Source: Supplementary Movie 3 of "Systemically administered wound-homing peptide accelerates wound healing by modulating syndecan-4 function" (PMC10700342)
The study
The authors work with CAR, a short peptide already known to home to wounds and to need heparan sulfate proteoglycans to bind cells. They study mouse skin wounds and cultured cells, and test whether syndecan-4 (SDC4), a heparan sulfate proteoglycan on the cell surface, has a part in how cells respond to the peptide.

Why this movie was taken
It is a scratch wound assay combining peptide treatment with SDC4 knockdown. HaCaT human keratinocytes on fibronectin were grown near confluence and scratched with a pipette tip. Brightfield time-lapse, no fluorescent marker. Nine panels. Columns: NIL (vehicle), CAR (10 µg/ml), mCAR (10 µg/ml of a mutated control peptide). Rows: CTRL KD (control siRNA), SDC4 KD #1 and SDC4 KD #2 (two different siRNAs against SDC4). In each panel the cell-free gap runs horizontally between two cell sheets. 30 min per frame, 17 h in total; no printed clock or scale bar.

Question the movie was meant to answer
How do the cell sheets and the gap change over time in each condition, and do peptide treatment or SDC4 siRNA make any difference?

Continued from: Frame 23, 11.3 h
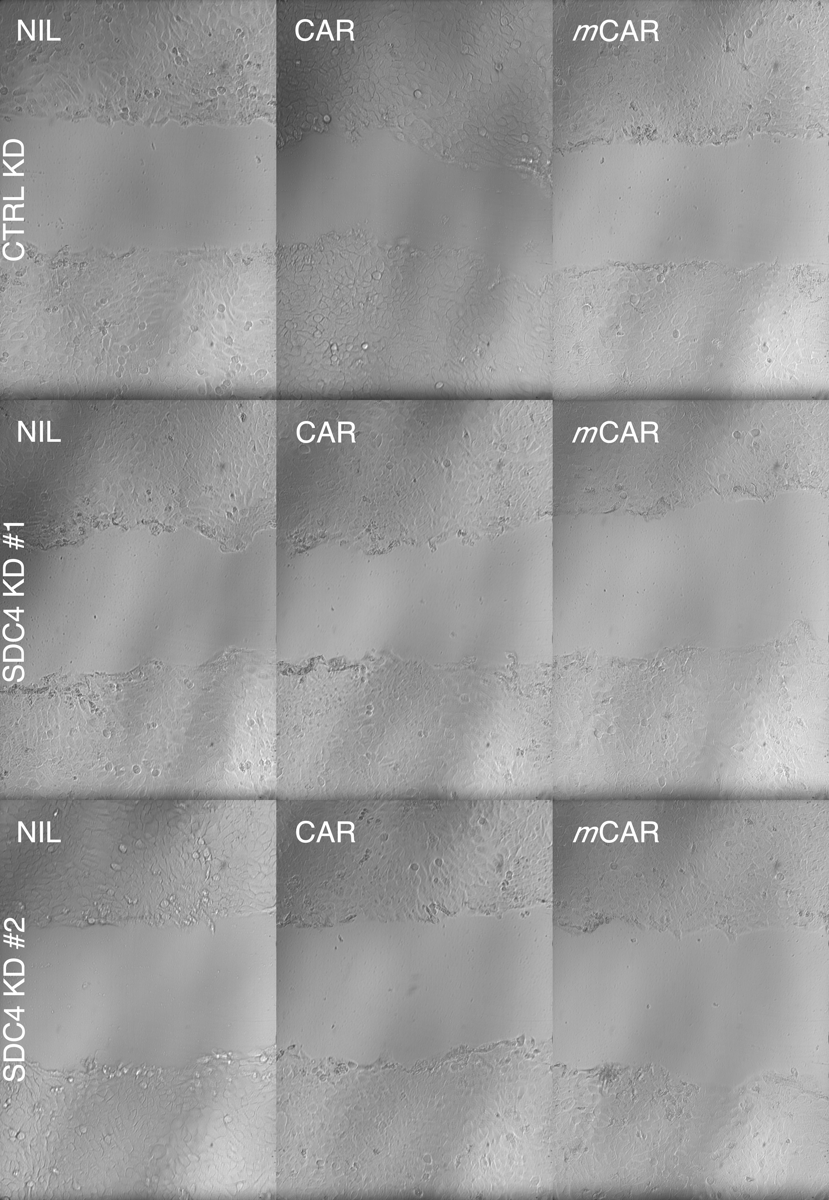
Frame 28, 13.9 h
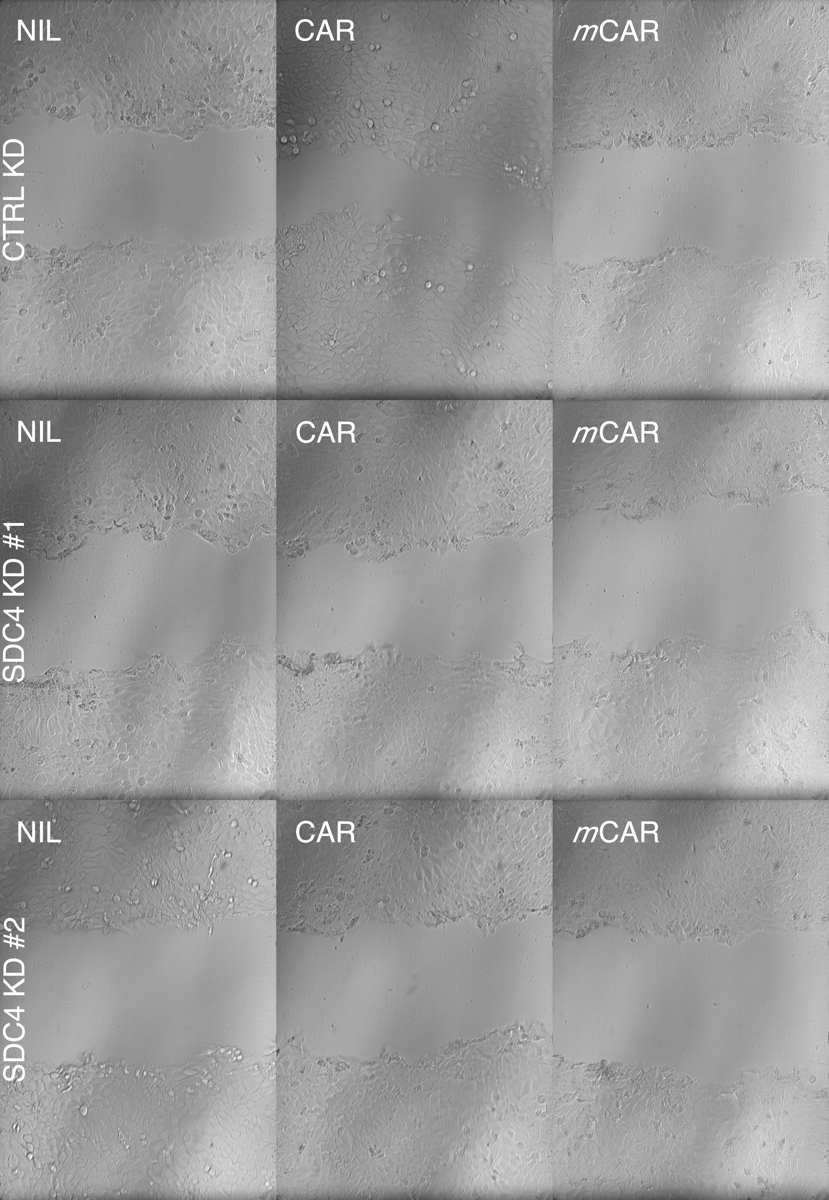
The control sheets given CAR are closing fast, and only about 35% of their gap remains. In CTRL KD CAR both fronts have advanced by similar amounts, and a band a few cells wide now separates them. Both fronts remain joined to the cells behind, so this is still sheet migration rather than escape of single cells. Bright rounded cells, some paired, have appeared well behind the edges. These are probably dividing, although loosening is possible; being few and scattered, they are unlikely to account for the advance.

CTRL KD NIL and mCAR have also moved, mainly from the upper edge in NIL and through a lower-edge bulge in mCAR, but only about a third as far. The peptide therefore seems to enhance a response keratinocytes already have, in a sequence-dependent way.

With CAR, the knockdowns keep pace with these untreated and mCAR controls. SDC4 KD #2 CAR even gains slightly more, mostly from below, and pushes small points from its upper edge; SDC4 KD #1 keeps its fold. Neither approaches CTRL KD CAR, which fits a need for SDC4 in the full response while leaving room for a small residual effect of CAR.

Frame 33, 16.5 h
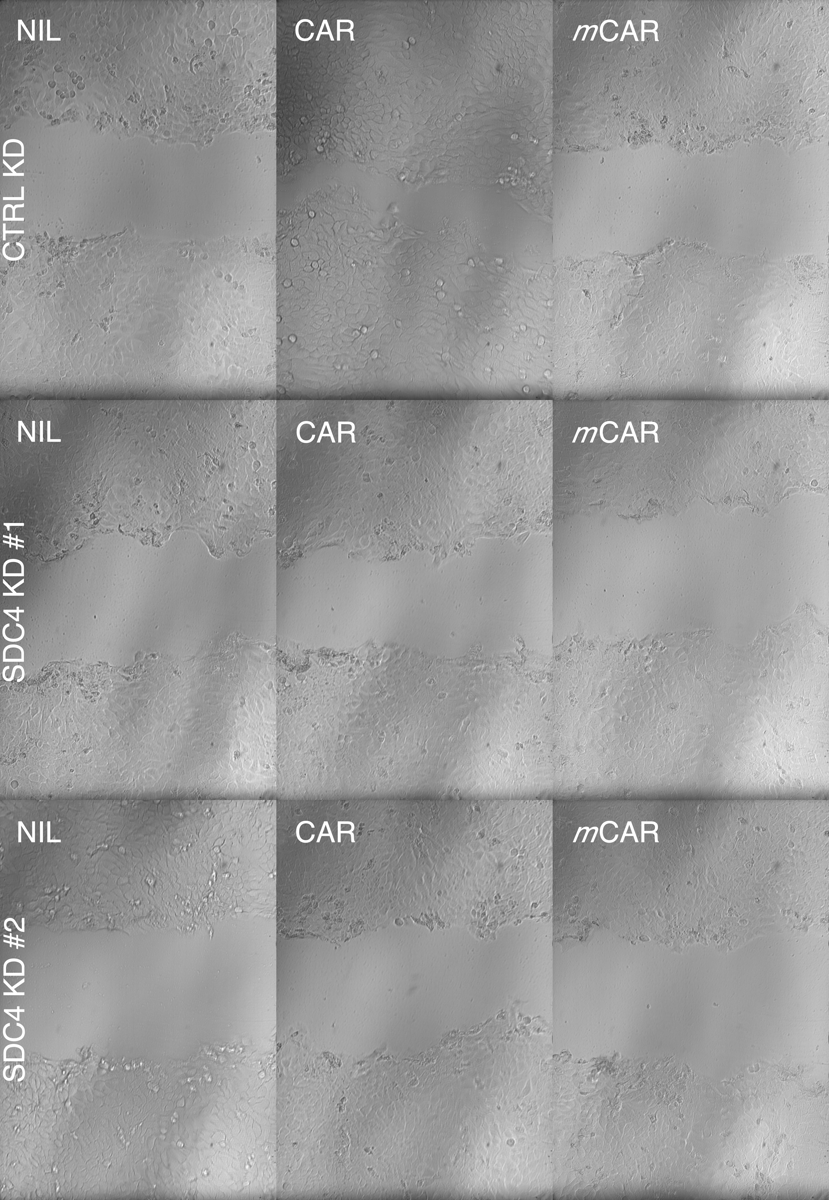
In the control sheets given CAR, migration is nearing gap closure. About 17% of the CTRL KD CAR gap remains: a strip roughly one cell wide along one half of the wound and a wider pocket along the other. Near the middle, a lone spread cell sits just ahead of the lower front, but the two sheets have not visibly joined. The cells behind remain a continuous layer, so collective traction is probably still driving closure. Where fronts meet, keratinocytes normally form new cadherin junctions and stop protruding, but that stage has not been seen here.

Rounded cells and pairs come and go in the lower CTRL KD CAR sheet, probably dividing. SDC4 KD #2 NIL also holds many bright rounded cells yet barely advances, so rounding alone does not predict closure.

CTRL KD NIL and mCAR creep on but keep wide gaps. In SDC4 KD #1 NIL the tongue extends slightly and its tip splits into two points, so these cells can still protrude. SDC4 KD #1 CAR gains no more than its NIL partner; SDC4 KD #2 CAR gains about twice as much as its slow NIL partner, yet less than half as much as control CAR. This supports SDC4 being needed for most of the CAR response. With one field per condition, a general slowing by SDC4 loss remains possible.

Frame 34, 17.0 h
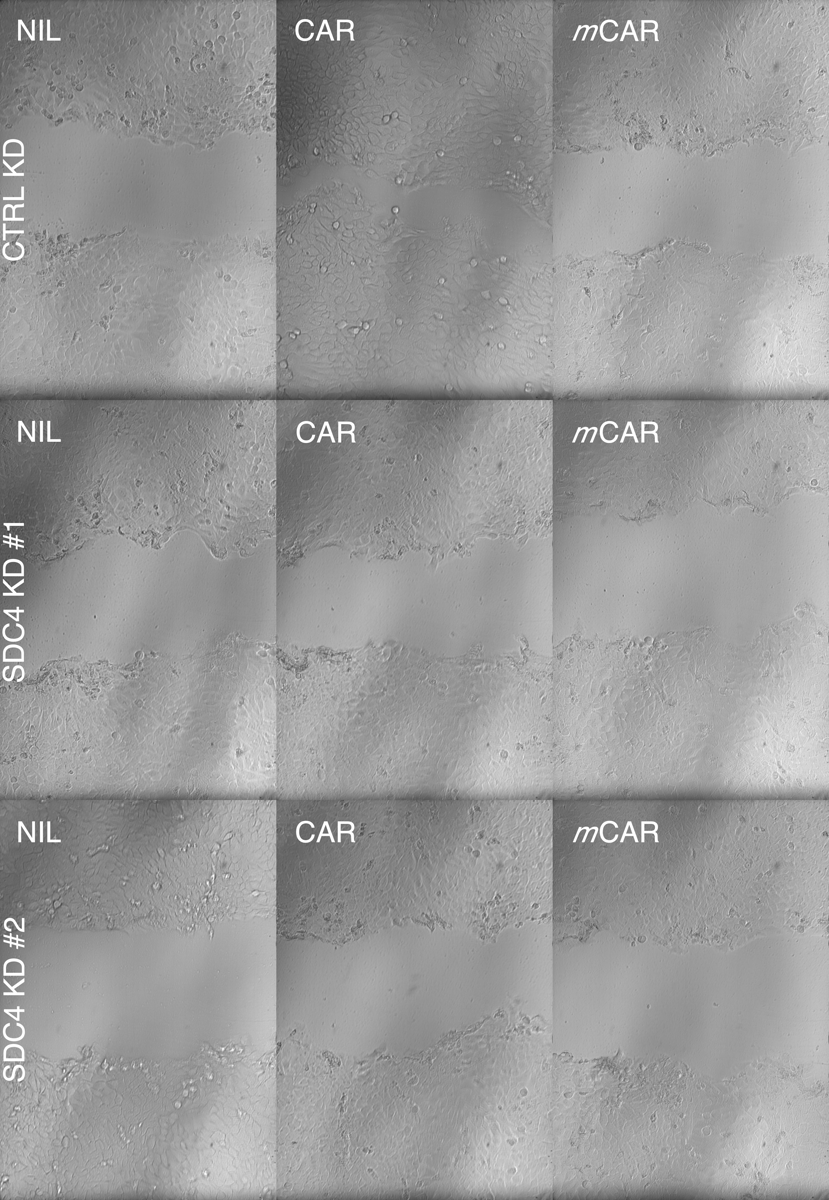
The control sheets given CAR are close to finishing closure, while the other sheets are still far from it. In CTRL KD CAR about 15% of the gap remains. Along half of the wound the fronts are now separated by less than a cell's width, with a wider pocket on the other side. The fronts still creep in this last half hour, so there is no clear arrest and no visible fusion to show contact inhibition. The lone cell ahead of the lower front has rounded up, perhaps to divide or because it is loosening. Bright rounded cells and pairs still turn over in the lower sheet, probably dividing.

In SDC4 KD #2 CAR, a rounded cell on the upper margin loses its round profile, by respreading or detaching, yet the folded edge stays put. Both CAR-treated knockdowns end with more than half of the gap open (about 54% and 60%), against 58% and 74% in their NIL partners and about 62% in control NIL and mCAR.

Overall, CAR speeds sheet migration in a sequence-dependent way, and two siRNAs remove most of that gain without stopping migration, consistent with SDC4 mediating the response. Replicates, knockdown checks and SDC4 rescue would be needed to separate this from torn margins or generally slower migration.

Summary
Scratched HaCaT sheets close a gap by collective migration: edge cells normally pull on fibronectin through integrin adhesions, and junctions draw followers along. In other cells, syndecan-4 helps integrins regulate Rac1 and adhesion turnover (PMC3202633). Here eight of the nine panels crept in from the start, losing about 5-8% of the gap by 1.5 h, with torn folds and the cells behind carried along. That advance then slowed, and many margins straightened or gathered in torn tissue (3.6-6.2 h). Control sheets given CAR did the reverse: they hardly moved for 1.5 h, then steadily accelerated, overtook the others by about 8 h and had about 54% of their gap left at 11.3 h, 35% at 13.9 h and 15% at 17.0 h. Their fronts stayed joined to the cells behind and came within a cell's width along half of the wound, without visible fusion. Control vehicle and mCAR sheets lost just under 40% of their gap, and the six SDC4-knockdown sheets about 26-46%. Several rounded cells became pairs and then flattened in place, so some cells divide, but closure looked mainly migratory.

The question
Largely answered for these fields. CAR strongly enhanced closure in control sheets, while mCAR stayed close to vehicle, so the effect depends on peptide sequence. Both SDC4 siRNAs removed most of it: CAR-treated knockdown sheets ended with 54% and 60% of the gap, against 58% and 74% for their NIL and 64% and 60% for their mCAR partners. A small residual effect with siRNA #2 is possible, since CAR beat NIL but not mCAR. The speed difference appears between 3.6 and 6.2 h, the lead in closure by 8.8 h, and both are plain at 13.9 and 17.0 h. Without CAR, one knockdown closed as far as control NIL and the other less, so SDC4 depletion does not paralyse the sheets. SDC4 therefore appears necessary for most of the response. One field per condition, torn margins and unseen knockdown efficiency limit certainty, and direct CAR-SDC4 binding is not shown.

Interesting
First, CAR-treated control sheets gained many bright rounded cells late (13.9-17.0 h), some paired. Rounded cells also increased in control NIL and SDC4 KD #1 NIL, where many look darker, so this may not be a CAR effect. It could be division, loosening or focus. Confidence is low; EdU, phospho-histone H3 and a death dye, with and without a division blocker, would separate these.

Second, CAR seems to sustain and speed a late phase of migration rather than start it. In the paper's companion movie without siRNA, vehicle and CAR sheets close similarly for about eight hours, then vehicle slows while CAR speeds up and closes. The initial stillness of control CAR here is not repeated there, so it is probably well variation. CAR may need slow signalling or adhesion remodelling; the delay is fairly clear, its cause unknown. Adding CAR before, at or six hours after scratching, while imaging Rac1 activity and paxillin, would test this.

Third, SDC4 KD #2 NIL accumulated bright, rounded or elongated cells, far fewer of which appear in SDC4 KD #1 NIL or in the CAR and mCAR panels with the same siRNA. It was also the slowest sheet, so it is a weak baseline for judging CAR with that siRNA. This could be local stress, weak adhesion or well variation rather than SDC4 loss. Confidence is low; replicate wells, death markers, adhesion assays and siRNA-resistant SDC4 would decide.

